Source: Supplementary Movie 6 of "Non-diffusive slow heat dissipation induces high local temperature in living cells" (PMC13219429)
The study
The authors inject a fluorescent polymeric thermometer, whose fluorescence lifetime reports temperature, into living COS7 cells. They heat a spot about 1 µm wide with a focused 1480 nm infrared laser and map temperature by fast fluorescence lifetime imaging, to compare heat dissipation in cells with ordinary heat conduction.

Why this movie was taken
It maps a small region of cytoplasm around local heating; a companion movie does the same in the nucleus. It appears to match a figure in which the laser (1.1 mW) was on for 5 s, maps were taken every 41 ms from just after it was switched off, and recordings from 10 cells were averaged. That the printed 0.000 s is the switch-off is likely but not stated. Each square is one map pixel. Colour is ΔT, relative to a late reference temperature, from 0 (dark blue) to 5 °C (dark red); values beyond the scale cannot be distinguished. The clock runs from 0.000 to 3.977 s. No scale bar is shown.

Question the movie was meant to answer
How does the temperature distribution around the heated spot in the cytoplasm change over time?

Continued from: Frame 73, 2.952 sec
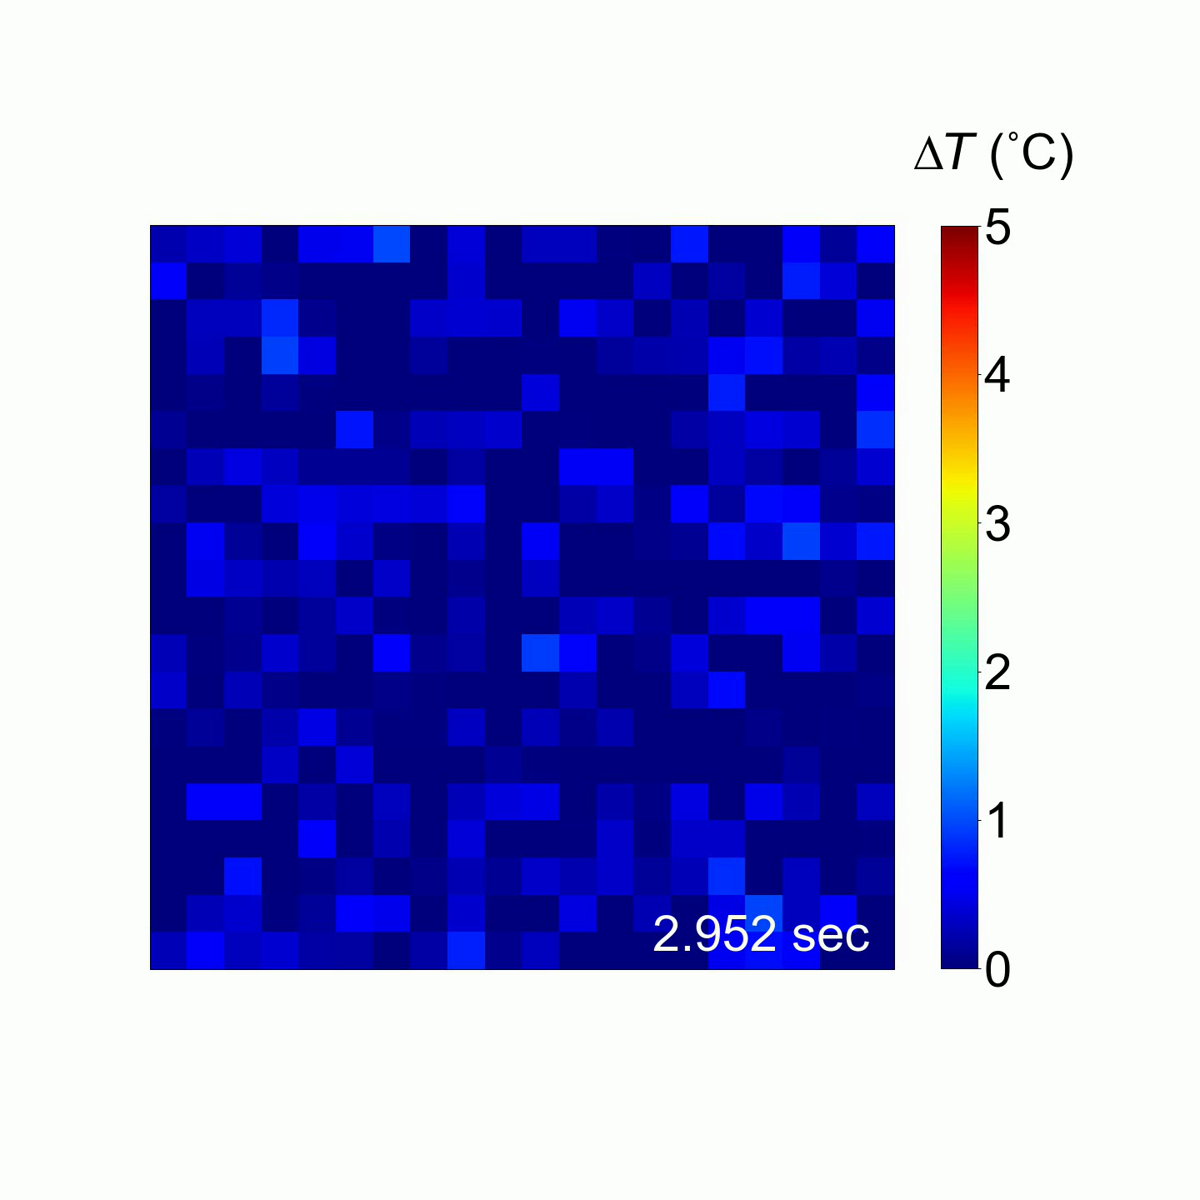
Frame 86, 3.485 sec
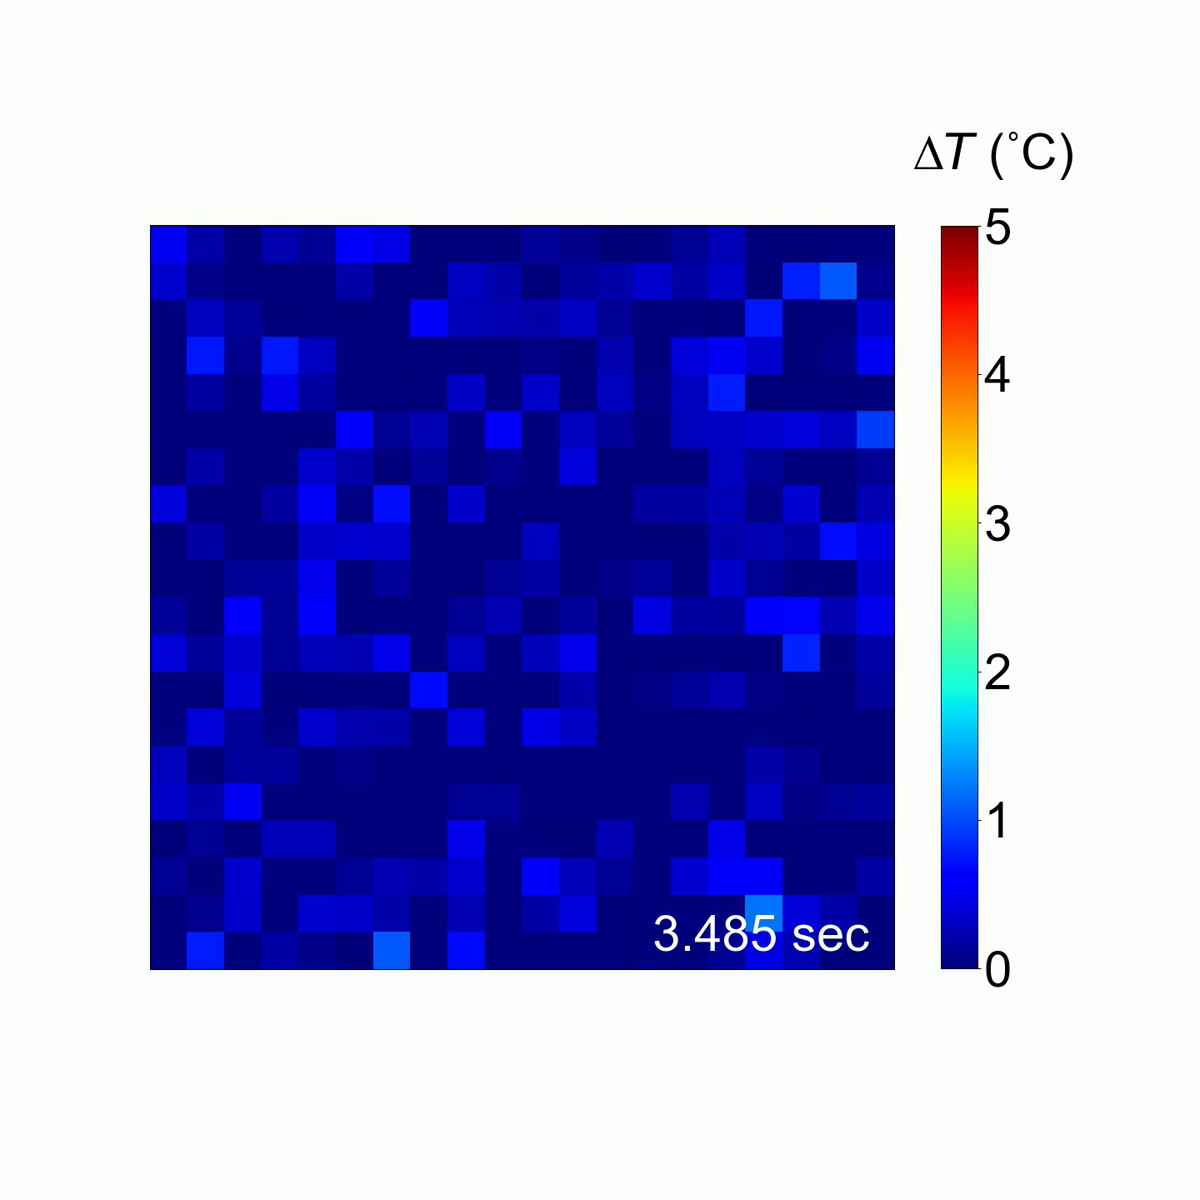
The cytoplasm is now steady within what this thermometer can detect in any one place. The typical reading slips from about 0.05 °C to about 0.02 °C over these 533 ms, with half the pixels at or near the bottom of the scale; a change this small is at the limit of what the whole map can resolve. Part of this agreement may be built in: if zero was set from late maps of the same recordings, average readings must approach it even if the cell and medium remain slightly warm.

The heated spot keeps no local excess. The pixel near the middle that read about 0.9 °C mostly stays near 0.5 °C or below, which supports noise over stored heat. One pixel near a corner recurs through much of the interval and still reads about 1.2 °C. Its failure to decline argues against a cooling structure or a rehydrating polymer and favours a fixed reference offset with noise on top.

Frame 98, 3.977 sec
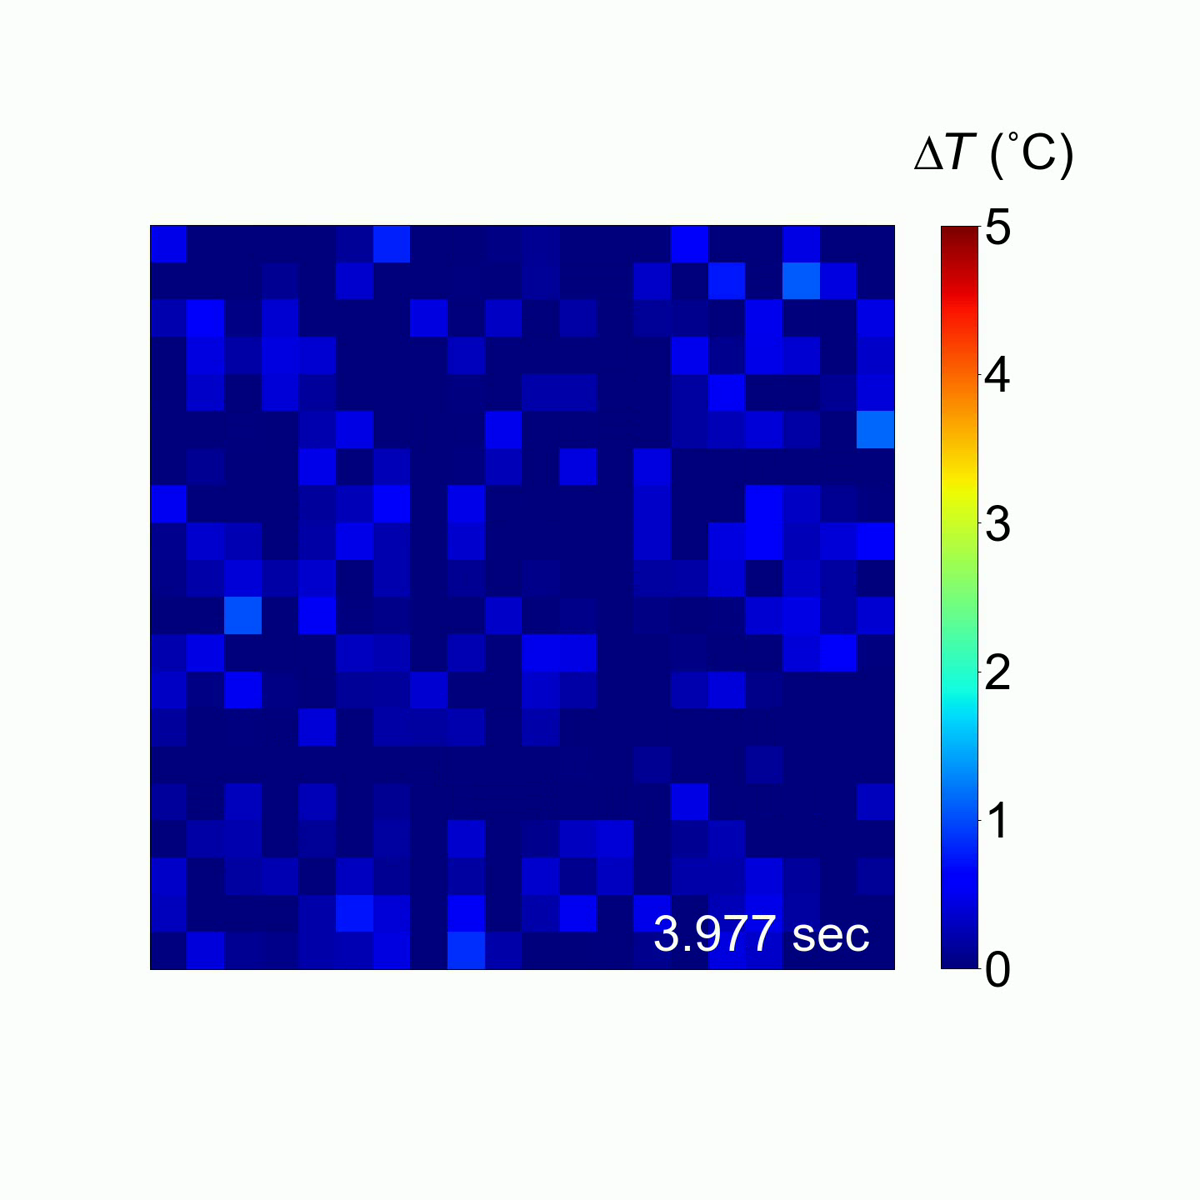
The cytoplasm shows no further resolvable cooling over these 492 ms. Its typical reading is within a few hundredths of zero, about half the pixels sit at the bottom of the scale, and the heated spot shows no steady excess. One edge pixel often reads about 0.9–1.1 °C without a lasting decline, which suits a reference offset. The corner pixel drops from about 1.2 to 0.5 °C but stays mostly between 0.6 and 1 °C on the way, as expected of a fixed offset with noise on top.

Over the whole recording, the cytoplasm lost its steep hot core within 41 ms, kept a small, non-spreading local excess that faded over roughly 0.6 s, and shed widespread warmth over a few seconds. The slow, nearly uniform tail is probably a warmed cell, medium and glass draining together. The local excess lasted far longer than conduction in water predicts, which suggests slower heat release near the spot, but slow thermometer recovery remains possible. Separating these would need the same heating in plain solution or another kind of thermometer.

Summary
Water in the COS7 cytoplasm absorbs the infrared light, and heat then passes through the crowded cytoplasm into the medium and glass. The polymer thermometer reports this by losing water and shrinking as it warms, as known for this family of probes (PMC4333297), so its lifetime reflects both temperature and the polymer's own recovery. At 0.000 s, at or near switch-off, the cytoplasm has a broad core at 5 °C or more and surroundings mostly at 3–4.8 °C. By 0.041 s most of it reads about 2.3 °C and the steep gradient has nearly vanished, as rapid conduction predicts. A small patch in the former core stays about 1 °C above its surroundings to 0.082 s, 0.4 °C at 0.164–0.246 s and 0.2 °C until about 0.6 s, fading in place without visibly spreading. The widespread warmth falls ever more slowly: about 0.8 °C at 0.164 s, 0.35 °C at 0.861 s and 0.1 °C at 2.419 s, then within a few hundredths of zero by 3.485 s. This tail is probably a warmed cell, medium and glass draining together.

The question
The movie answers the question partly. The cytoplasm goes from a hot core with cooler surroundings (0.000 s) to a nearly uniform, mildly warm field with one small warm patch (0.041 s). The field then cools almost evenly toward the late reference (to 3.977 s), while the patch loses its excess with a decay time of roughly 0.2 s. The true peak is hidden by saturation, the fastest cooling by the 41 ms interval, and the last hundredths of a degree by scatter and the late reference. The lingering patch departs from plain conduction in water, but the movie alone cannot say whether heat or the thermometer is slow.

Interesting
First, the former core keeps an excess for about 0.6 s, longer than conduction in water should allow, and even sixfold poorer conduction (reported for cells, PMC10707128) would give only milliseconds. Local structures may release heat slowly, or the polymer may rehydrate slowly. In the companion nuclear movie the excess is wider and lasts longer (decay time about 0.45 s), although its first map is cooler overall, so the persistence varies with the local environment. Confidence that the excess is real is high; its cause is open. The same heating in thermometer solution and in fixed cells, plus a second type of thermometer, would help separate these.

Second, cooling slows progressively: halving from 2.3 °C takes under 0.1 s, but from 0.4 °C nearly 1 s. The slowing is clear; a heated reservoir outside the cell is a probable cause. In single-cell movies from the same study, lifetime far from the spot keeps about 40% of its rise roughly 0.27 s after the last heated frame with 5 s of heating, but about 12% with 500 ms. A reservoir that fills during heating predicts this, though only one cell of each is shown. Measuring temperature in the nearby medium would test it.

Third, the hot core at 0.000 s reaches one edge and falls off toward the opposite one, although the lingering patch lies nearer the cooler side. The nuclear movie shows a similar imbalance. An off-centre heated spot would make the nearer side hotter, so cooling during the scan or another shared recording effect is more likely than a property of the cytoplasm. The asymmetry is clear, but its cause is uncertain. Reversing the scan direction would test it.

